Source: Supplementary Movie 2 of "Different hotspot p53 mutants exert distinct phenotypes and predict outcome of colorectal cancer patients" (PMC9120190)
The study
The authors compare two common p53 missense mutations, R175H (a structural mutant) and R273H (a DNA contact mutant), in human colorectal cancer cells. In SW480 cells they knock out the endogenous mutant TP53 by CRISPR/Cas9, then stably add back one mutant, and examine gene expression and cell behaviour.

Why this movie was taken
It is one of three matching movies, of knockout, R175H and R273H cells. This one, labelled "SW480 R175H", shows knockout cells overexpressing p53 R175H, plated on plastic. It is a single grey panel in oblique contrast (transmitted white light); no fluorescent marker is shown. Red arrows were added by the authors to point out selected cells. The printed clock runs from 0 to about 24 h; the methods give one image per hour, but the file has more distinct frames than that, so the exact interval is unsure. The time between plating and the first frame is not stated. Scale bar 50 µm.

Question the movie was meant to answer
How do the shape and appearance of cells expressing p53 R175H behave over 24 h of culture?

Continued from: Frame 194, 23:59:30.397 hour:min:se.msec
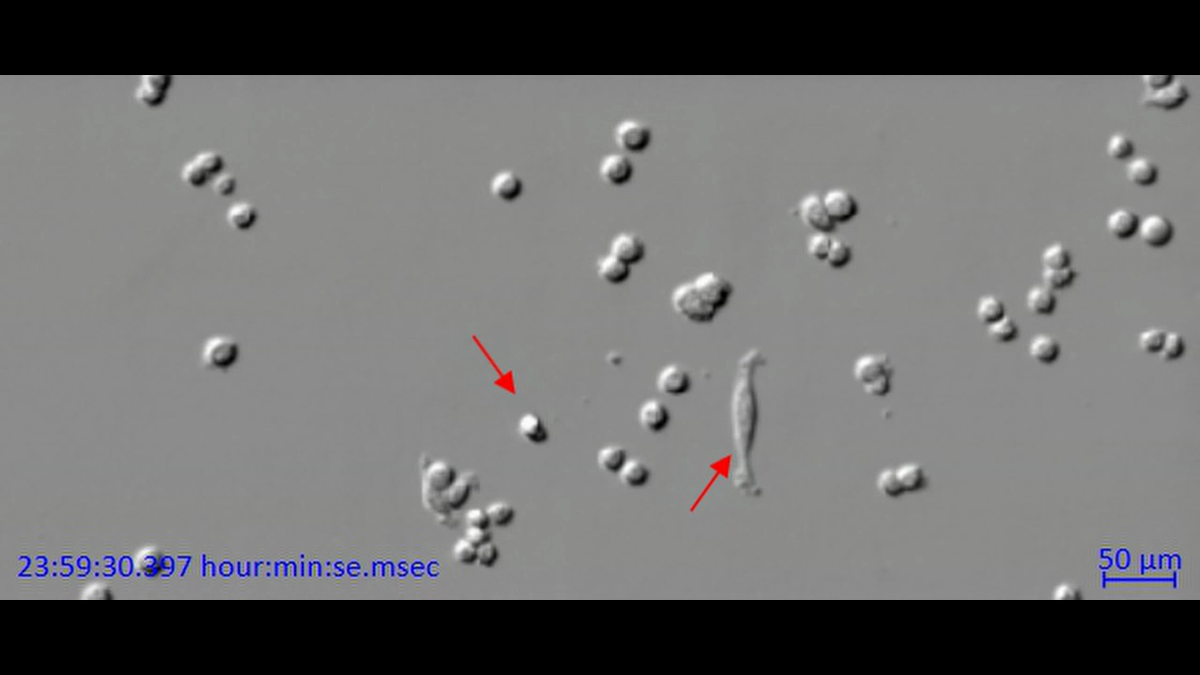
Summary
Spreading on plastic depends on integrin adhesions and actin-driven protrusion overcoming cortical tension. Here, tension probably prevailed in most cells. All began as compact spheres, and most were still round at 24 h. The doublet at the upper arrow became a bipolar spindle from 2 h, reached about 65 µm by 5 h, broke into bulges from 12 h, gathered its body at 14 h and was two spheres at 15 h. A groove at 2 and 14 h, the full size of the two spheres, and their own probable divisions at 21 and 23 h make two cells lying side by side likelier than one cell dividing at 15 h. Those cells re-spread at 16 h, then rounded by 19 h. The lower-arrow cell repeatedly exchanged fringes until 18 h, then built a lasting axis, growing from about 52 µm at 20 h to 93–99 µm at 23–24 h. The lower-left trio gained a flatter sheet late.

Meanwhile, large spheres were repeatedly replaced in place by two smaller ones, notably at 7, 13, 18 and 22 h. With probable division and some drifting arrivals, visible cells rose from about 28 to 50. Many pairs turned, and some cells moved, as if loosely held.

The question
The movie largely answers the question for this field. R175H-expressing cells mostly remain round, poorly spread and apparently weakly attached for 24 h, while a minority produce unstable fringes or bipolar spindles. The 0 h frame shows the uniform starting spheres; 9 h, the upper spindle among round cells; 15 h, its replacement by a rounded pair; 20 h, the lower cell's developing axis; and 24 h, one long spindle amid still-rounded neighbours. The arrows mark the cells that spread, not the average.

The matching movies put this in context. Knockout cells also start round and mostly stay so, with a few spread by 24 h. R273H cells start round too, but several are already flattened by 8 h and many are spindle-shaped or polygonal by 24 h. By rough count, clearly spread cells at 24 h are about one in ten with R175H, one in five in the knockout and more than one in three with R273H. So R175H does not appear to cause the rounding; it simply fails to promote spreading beyond the knockout, unlike R273H. One field each, hourly images and unknown plating times limit this, and attachment strength is only inferred.

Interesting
First, cells probably divide without first spreading. This could mean weak anchorage dependence, or commitment to division before plating. I am confident in several divisions, less so in the reason. A FUCCI cell-cycle reporter, EdU labelling and growth on non-adhesive plates would test it.

Second, spreading is rare and reversible, yet can become sustained: the lower-arrow cell probed for about 18 h before elongating for several hours. This suggests an adhesion threshold, possibly set by cell-cycle stage or, since R273H cells spread earlier, by which p53 mutant is present. Confidence is high for the behaviour in this cell, low for a threshold. Image paxillin and actin live, stain p53 in the same cells, compare several fields of all three lines, and vary collagen or fibronectin coating.

Third, many pairs rotate or shift while remaining joined, and two cells probably shared one spindle, suggesting that cell–cell contact, or a persisting midbody between sisters, can outlast grip on plastic. Confidence is moderate because other pairs separated. Test with a membrane label, E-cadherin blocking, midbody labelling, imaging every few minutes and a controlled wash-off assay.

